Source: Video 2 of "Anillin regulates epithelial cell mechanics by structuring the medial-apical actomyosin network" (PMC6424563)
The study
The authors change the level of anillin, a scaffold protein that binds F-actin and myosin II, in the animal cap epithelium of living Xenopus laevis embryos at gastrula stage, and test what this does to the mechanics of cells and tissue. One of their tools is cutting single cell-cell junctions with a laser.

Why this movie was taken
It is an example of a junction cut in an embryo overexpressing anillin. A two-photon laser cuts a small site in the centre of one junction between two cells. The same field is shown in two grey panels. Left: E-cadherin-3xGFP, marking cell-cell junctions. Right: Anillin-3xmCherry, the overexpressed protein itself, which highlights the apical cell surface as well as the junctions. Single-plane confocal movie; the printed clock runs from -10.3 s to 44.0 s, with the cut at time 0 (stated for the companion movie). The cut site is not marked in the two frames seen. Scale bar 10 µm.

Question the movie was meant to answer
When one junction is cut in this tissue, how do the junction, its end points (vertices) and the neighbouring cells move, if at all, and in which directions?

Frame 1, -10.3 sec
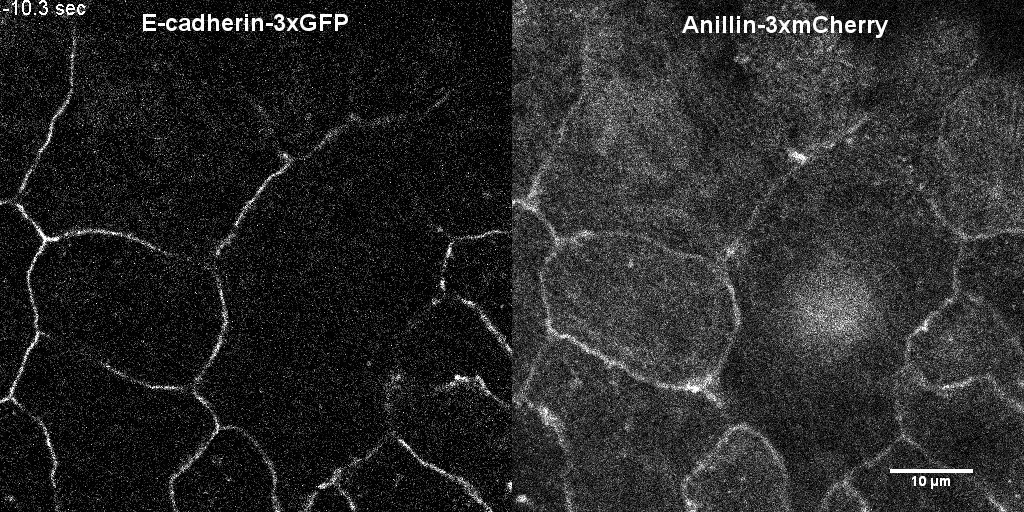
This sheet of animal cap cells is held under tension by actomyosin at the cell apices. Each cell has a contractile belt along its junctions, coupled to its neighbours' belts through E-cadherin and catenins, and a medial-apical network across its free surface. The belt pulls along a junction and the medial network pulls inward on it, while neighbours, cytoplasmic pressure and viscous drag resist. Anillin binds F-actin and myosin II, so extra anillin could shift how force is divided between these two networks. Cutting one junction tests this: vertices springing apart would report tension along the junction, whereas sideways movement would report pull from the cell surfaces.

Ten seconds before the cut, the epithelium is intact. E-cadherin outlines closed contacts, and gaps in the outlines are probably where junctions leave the single focal plane. Anillin lies along the same junctions, is concentrated at several vertices, and forms a haze over many apices, so it is placed to act on both networks. The large central cell shows less of this haze; the diffuse glow within it may be its nucleus, where interphase anillin is known to reside, or a domed surface. Its border with the smaller rounded cell bows into it, so forces across that junction are probably unequal. Stillness cannot reveal their size.

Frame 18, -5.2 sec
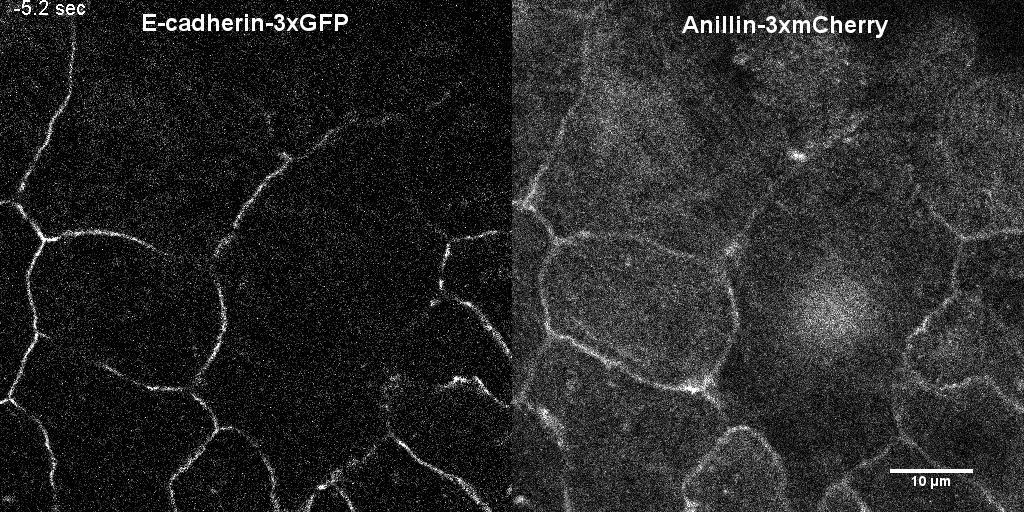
The sheet stays in mechanical balance over these five seconds. The vertices that can be followed keep their places to within about 0.1 µm, no junction shortens or lengthens measurably, and the rounded cell's border still bows into the large central cell. Belts, apical networks and whatever resists them are therefore nearly balanced on this timescale, although actin and myosin are probably turning over throughout. Balance does not mean slack: a strongly and a weakly tensed sheet could look equally still.

Anillin also holds its pattern, remaining concentrated at the same vertices and along the junctions, with no contractile flare crossing an apex. The diffuse glow in the central cell stays put, which fits a nucleus but does not rule out a domed surface. Before the cut, then, the cells supply a very quiet baseline, so even a displacement of half a micrometre afterwards would exceed the movement already under way.

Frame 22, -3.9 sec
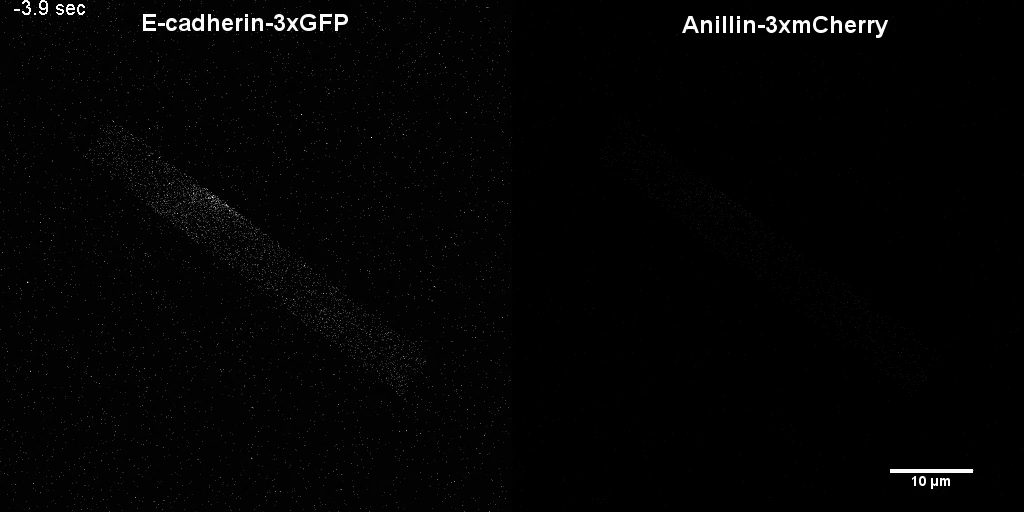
The cells' response, if any, is hidden at this moment. Junctions and apices drop out of view together within 1.3 seconds, far too fast and too uniformly for E-cadherin contacts to come apart or anillin to leave the cortex across the whole sheet. The straight-edged, grainy strip, about 6 by 47 µm, is therefore an imaging or laser-scan artefact and not a new actomyosin cable. It crosses the border between the large central cell and its upper-left neighbour almost exactly at a right angle, so it is probably the area swept by the two-photon laser; a companion recording shows similar strips in control and anillin-depleted embryos, so extra anillin does not cause it.

The strip is stronger in the E-cadherin channel, with a denser patch that lies mostly over the upper-left neighbour's apex and only just reaches that border. It does not follow the line of a contact, so it is probably not junctional E-cadherin, and the strip spans several cells and cannot be taken as the cut site. No vertex can be followed, so this interval neither shows recoil nor rules it out. The clock still precedes zero; the next readable outlines must be compared with the quiet baseline at -5.2 seconds.

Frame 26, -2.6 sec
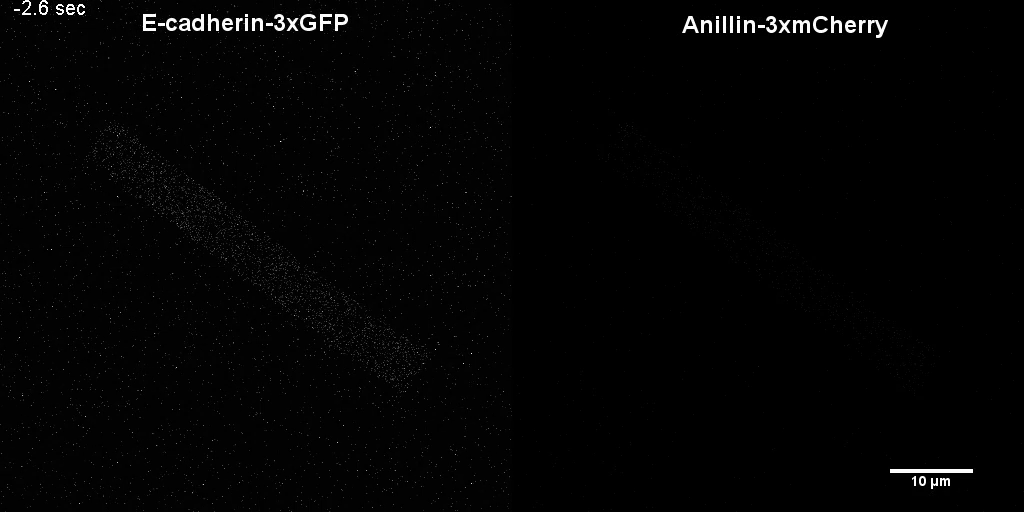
The cells still cannot be followed: no junction or apex is readable in either channel, so a recoil could be absent or already under way. One thing does change. The denser E-cadherin-channel patch over the upper-left neighbour's apex, beside its border with the large central cell, is gone after 1.3 seconds, while the rest of the strip persists. Because the strip holds its place, it remains a scan artefact rather than tissue structure.

The patch lay mostly away from the contact, so a brief flash of light emitted under the beam explains it better than junctional E-cadherin-3xGFP that was bleached or destroyed. Its loss therefore does not prove that the actomyosin belt was severed. This matters because, in other epithelia, a cut junction recoils fastest in the first moments and then slows as drag and neighbouring cells take up the load. If cutting has begun, the earliest and most informative movement is falling within this blind period.

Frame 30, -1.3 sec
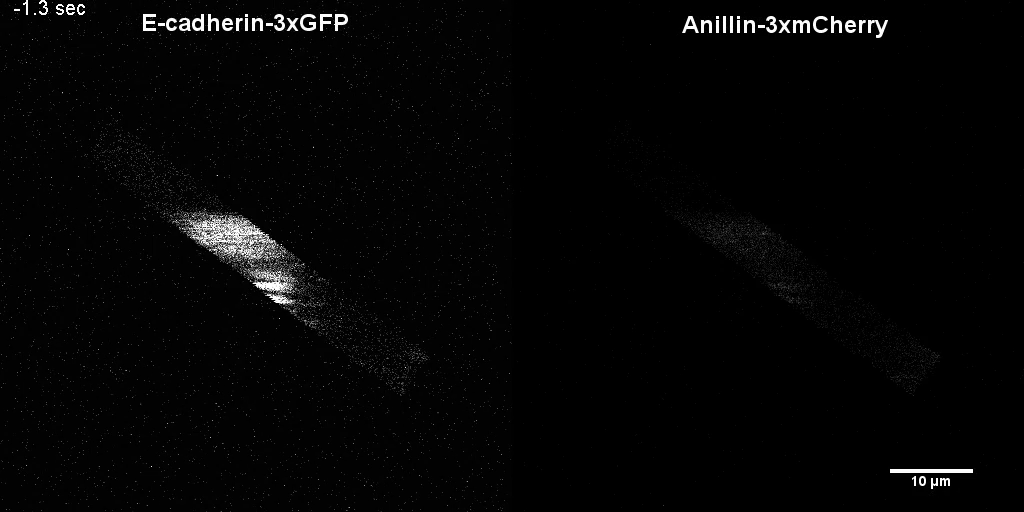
The cells are probably absorbing the two-photon pulses now, the step meant to sever the actomyosin belt and the adhesions attached to it, but their mechanical response remains hidden. The middle of the strip flares strongly in the E-cadherin channel and weakly in the anillin channel at the same place. Emission in both channels fits two-photon-excited fluorescence or broad-spectrum light from heated or damaged material better than sudden recruitment of both proteins within 1.3 seconds. The flare begins abruptly along a scan line and breaks into streaks, so part of its shape may record when light was emitted rather than cell structure.

This return of signal makes permanent bleaching or loss of junctional E-cadherin a weaker explanation for the earlier patch's disappearance; a passing flash is more likely. The flare spans well over 10 µm, so it does not locate a small cut. No junction or vertex is readable, so neither severing nor recoil is shown yet.

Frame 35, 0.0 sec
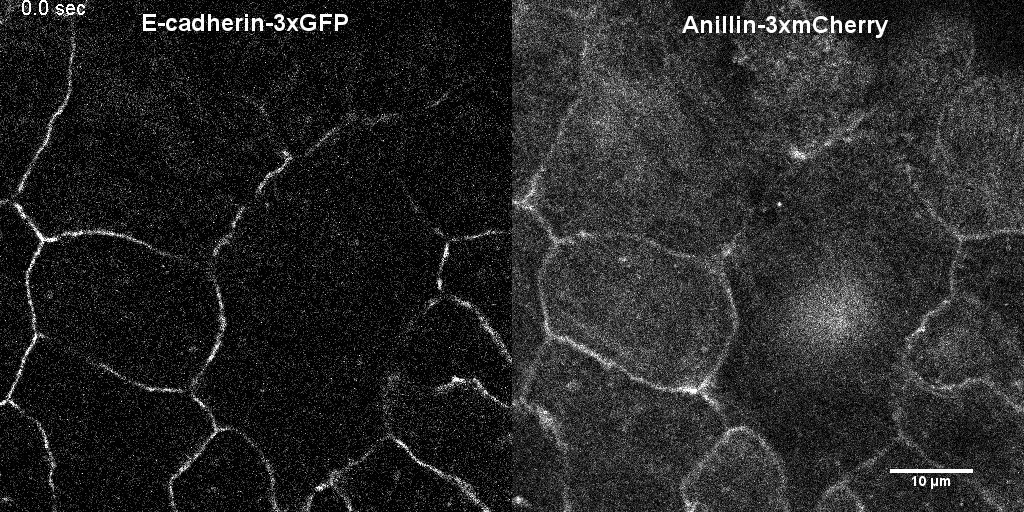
The large central cell and its upper-left neighbour have probably just taken the cut along their shared border. E-cadherin now breaks there over roughly 2-3 µm, near the middle of the junction, and anillin is almost absent along much more of it, although it persists toward both ends. The gap sits by the upper edge of the earlier flare, so local bleaching or loss, which I had judged less likely, is plausible again.

A gap in fluorescence alone does not show that the actomyosin belt was severed. The remaining E-cadherin pieces still lie along one course, with no open hole between the cells. Their waviness might reflect slackening, but uneven bleaching or focus could look similar. The rounded cell still bows into the central cell, and the surrounding contacts remain intact, so any disruption is local. The end vertices, about 15 µm apart, are readable again; whether they keep separating, or the junction shifts sideways, will test whether tension was released.

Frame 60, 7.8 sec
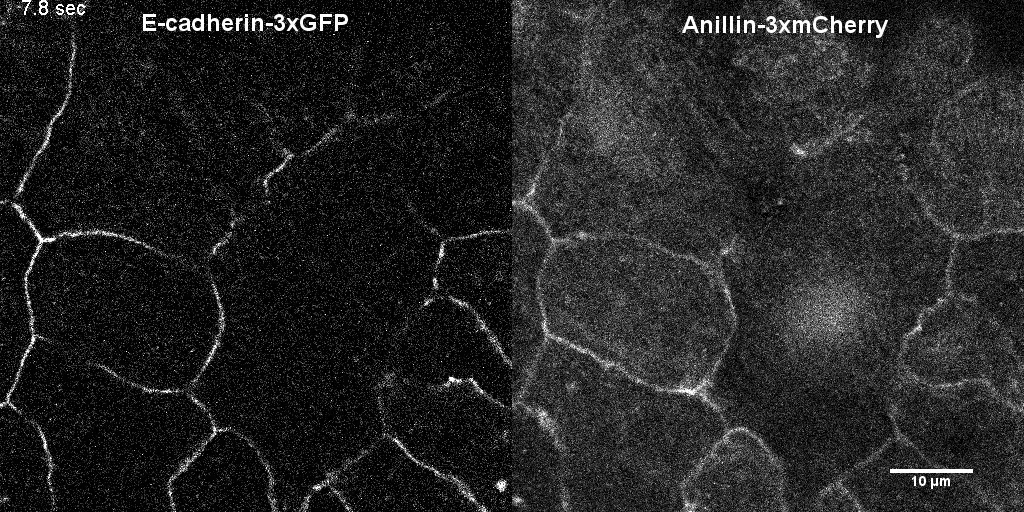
The cut junction is now coming apart locally, while its end vertices hold their places. For about 5 s the E-cadherin fragments stay in line, roughly 2 µm apart. By 6.5-7.8 s the break reaches 3-4 µm and the stumps' tips splay: the lower tip splits into a small fork, and the upper one bends toward the large central cell. Two cell edges parting from each other would look like this. An anillin-poor spot at the cut also lengthens to about 4 µm, and its anillin falls from about two-thirds to one-half of that over the neighbouring apices. Growth after the laser has stopped favours real mechanical disruption over bleaching alone.

The vertices remain about 15 µm apart, so the sheet shows no clear end-to-end recoil. This is early to judge: in a companion control recording the vertices had parted by only about 0.6 µm at this time, and a fast phase may have passed unseen. Probably the medial-apical networks now carry or resist much of the load, with drag slowing the motion. Fine anillin striations in the upper-left neighbour's apex become a little clearer but keep the direction they had before the cut; other anillin-overexpressing cells carry similar bundles without any wound, so stretching is only one explanation. Vertices on the far side of the central cell move about 0.7 µm toward the cut, of which about 0.4 µm is a shift shared by the field.

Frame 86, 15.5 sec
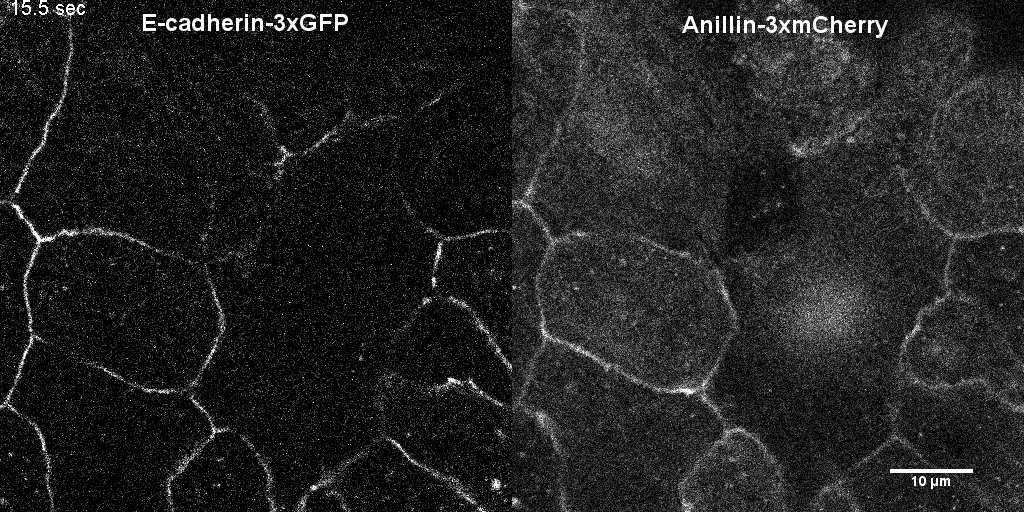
The two cells sharing the cut junction are now unzipping and pulling apart sideways. From about 9 s each E-cadherin stump is split into two faint arms, one along each cell's edge, and the forks travel toward the end vertices. In the lower part of the junction the two edges separate steadily from about 10 s, each moving off at roughly 0.6-0.7 µm per second. The anillin-poor patch at the cut grows with them, has a sharp edge by about 13 s and is now about 10 µm across. The upper vertex still holds, but between 14.2 and 15.5 s the last of the lower stump and the anillin concentrated at the lower vertex vanish together, so the opening has reached the rounded cell's corner.

This direction fits pull from the medial-apical actomyosin of the two cells, which the severed junction probably no longer resists. Smooth opening followed by an abrupt loss at the corner suggests that the bicellular contact peels gradually while the corner holds until load has built up on it. Until 14.2 s the two vertices stay about 15 µm apart, separating by no more than about half a micrometre. Bleaching cannot readily explain a patch that keeps growing after the cut, though a single plane cannot tell an open gap from cell edges dipping out of focus. Other contacts hold their shape, and no anillin gathers along the new edges, so a repair response is not yet visible.

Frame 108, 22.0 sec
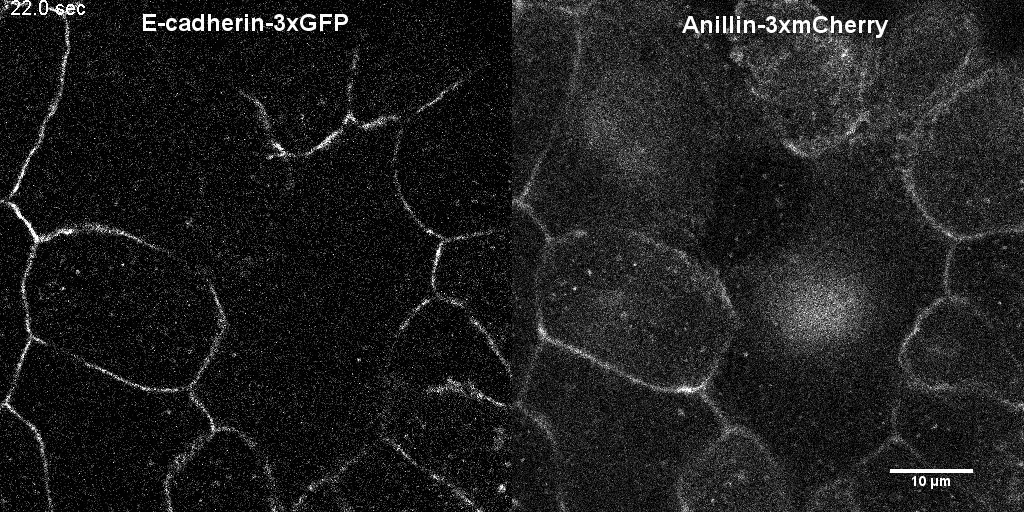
The two cells continue to separate sideways, and the opened corner of the rounded cell widens. The anillin-poor patch grows from about 10 µm to roughly 13-14 µm across, mostly in the first 4 s and then more slowly. The central cell's E-cadherin edge shows the same slowing. Medial-apical pull being met by drag and neighbouring cells would explain this. The two faint E-cadherin lines fade. The upper fork has run up to the upper vertex by about 17-18 s, so the short stump there that points toward the upper-left neighbour is probably that cell's detached edge, yet the vertex itself holds and shifts by less than a micrometre. E-cadherin remains missing at the rounded cell's former corner, and its anillin edge has become broader and frayed.

Focus has also changed relative to the sheet since about 19-20 s. Distant contacts sharpen, apical haze thins, and a second diffuse glow emerges in the upper-left neighbour, strengthening the nuclear interpretation of both glows. Some apparent widening and E-cadherin loss may therefore reflect a deeper optical section, but most of the widening came before this change. Scattered anillin puncta lie within the patch, but no continuous band encircles it, so wound closure is not evident.

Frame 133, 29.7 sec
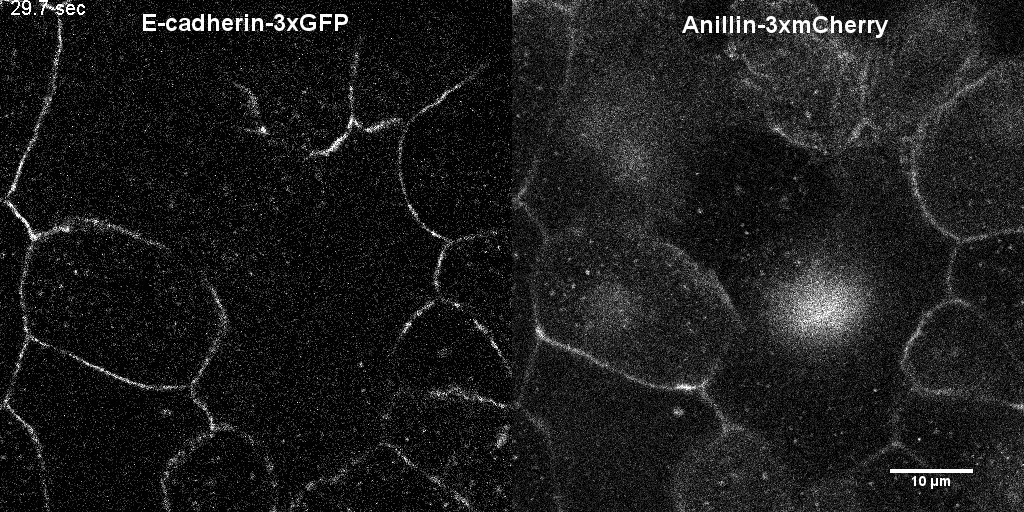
The tear has now reached the upper end of the cut junction, so the upper cell is losing its shared corner with the two separating cells. Its E-cadherin outline stays nearly continuous until about 25 s, then parts, mostly by 27 s, leaving a break of roughly 6 µm. The nuclear glows are about equally bright across those two seconds, so a focus step does not explain the parting. The tip on the upper-left neighbour's side retreats about 3 µm, while the next intact vertex toward the central cell barely moves. The upper cell's anillin-bearing edge persists across the break, so contacts probably failed while its own cortex stayed largely intact.

The anillin-poor patch extends further into the upper-left neighbour and is now about 18-19 µm across. Several surrounding vertices shift by only about 0.4-0.6 µm, those to either side moving outward, which fits apical tension spreading the opening. However, all three diffuse glows, including one in the rounded cell, strengthen in the last second, so a deeper focal plane could exaggerate the spread. Both original vertices are lost, but the anillin edges of the upper and rounded cells, which face each other along the old junction line, have moved apart by only about 1-2 µm, far less than the sideways opening. No closing anillin ring is evident.

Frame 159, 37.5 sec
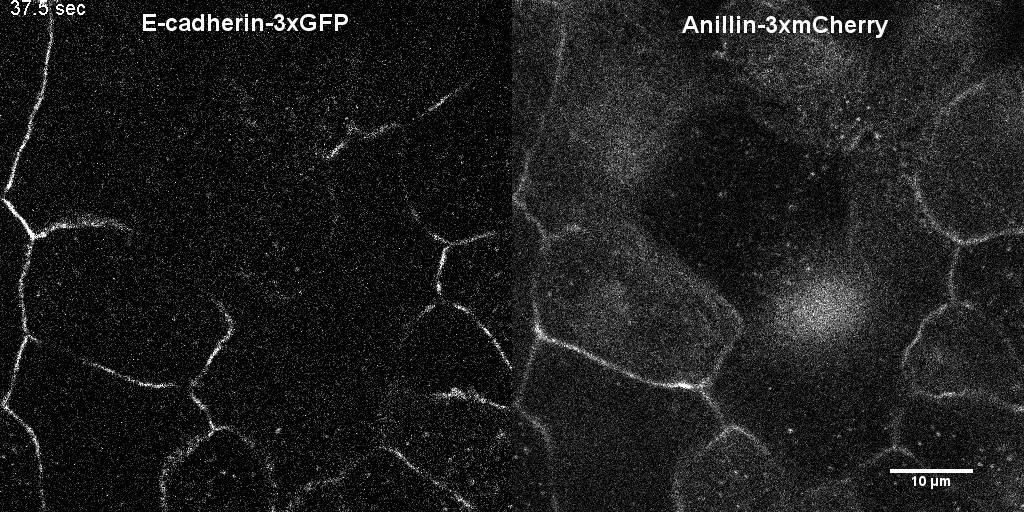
The tear is now spreading along the rounded cell's border, and the large central cell continues to retreat. The central cell's edge moves back gradually by about 2 µm and sharpens, leaving the anillin-poor patch roughly 20 µm across. E-cadherin along the rounded cell's exposed border recedes step by step, widening its break from about 6 to 13 µm. Anillin persists there as a straighter edge, with faint striations running parallel to it inside the cell. Probably the contact has peeled away while the rounded cell's cortex is stretched by pull from its neighbours, though early actomyosin reorganisation at a free edge could look similar.

The nuclear glows dim after 34.9 s and apical haze returns, suggesting a shallower plane, yet the patch stays wide. A deeper section therefore cannot account for all the widening. Conversely, the upper cells' E-cadherin fades together in the last 1.3 s, more likely from focus than new rupture. Distant vertices near the central cell barely move, and puncta still form no closing ring.

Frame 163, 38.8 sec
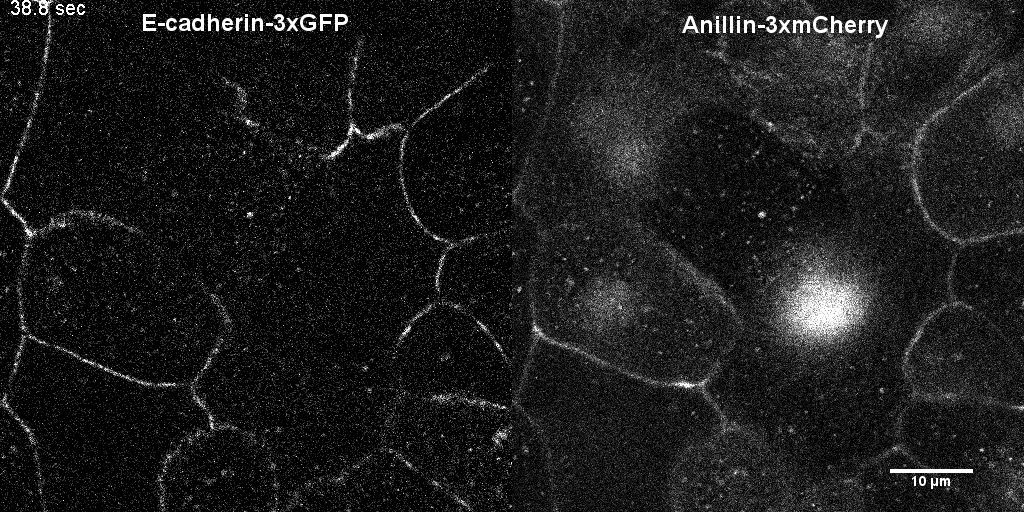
The torn cells barely move in this interval; what changes is mostly the depth at which they are sectioned. All the nuclear anillin glows brighten, most strongly in the large central cell, while apical haze thins. Anillin could not plausibly enter several nuclei within 1.3 s, so this fits a deeper plane.

The upper cells' E-cadherin contacts reappear, including their three-way vertex, so their fading at 37.5 s was not rupture. The break beside them persists at roughly 9 µm, spanned by the upper cell's ragged anillin edge, which supports failed adhesion over a surviving cortex. The rounded cell's E-cadherin returns slightly at both ends of its gap, so part of the 13 µm I reported was probably focus.

Its exposed anillin edge remains straight but broad. The central cell's edge is no longer distinct, so widening cannot be measured. Distant vertices stay within baseline drift. The clearest particle in the patch appears in both channels, suggesting debris, a vesicle or an autofluorescent granule rather than assembly of a closing ring.

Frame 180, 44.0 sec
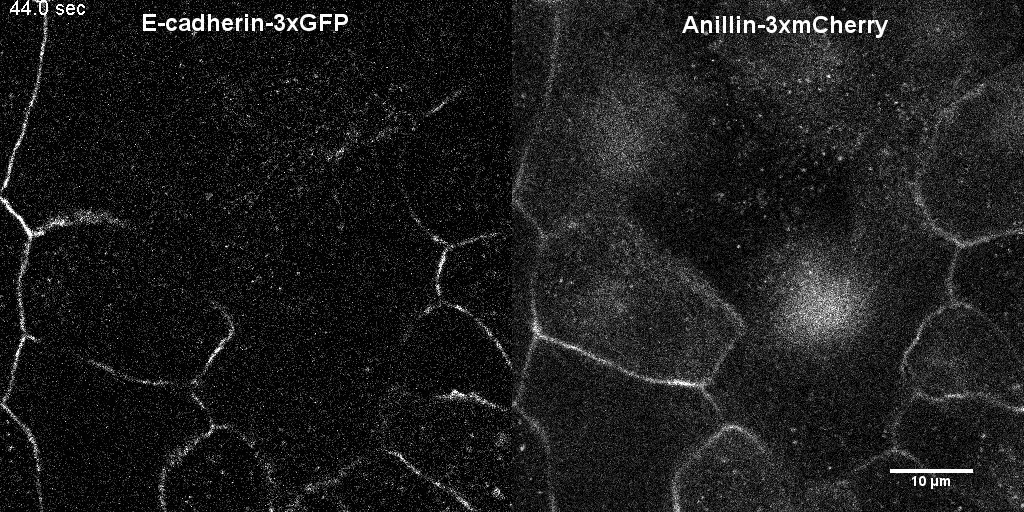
The opening persists 44 s after the cut, with the tissue near a new mechanical balance in the parts that can be followed. Distant vertices stay within about 0.2 µm, the patch remains about 20 µm across, and the rounded cell's exposed anillin edge remains straight, so probably apical pull is now largely met by neighbours and drag. The central cell's E-cadherin edge still creeps back very slowly, and slow tearing could go unseen at the upper end.

After 40.1 s the nuclear glows dim, and the upper cells' E-cadherin corner and anillin edge dissolve into haze and puncta, fitting a shallower plane. The rounded cell's lower-left contact, far from the cut, also loses part of its E-cadherin line while anillin there stays continuous, so missing E-cadherin over persistent anillin is not by itself proof of failed adhesion. The break along the rounded cell's exposed border is better supported: it stays about 11 µm long at 38.8-40.1 s, when the glows are brightest, and about 14 µm in the shallower views that follow.

The scattered puncta form no closing ring. Overall, the clearest response was sideways separation of the two cells. Along the old junction line, the vertices parted by no more than about 0.5 µm while both were readable, and the two end cells' edges by only about 2 µm in all, consistent with strong medial-apical pull. One movie alone cannot attribute this to extra anillin.

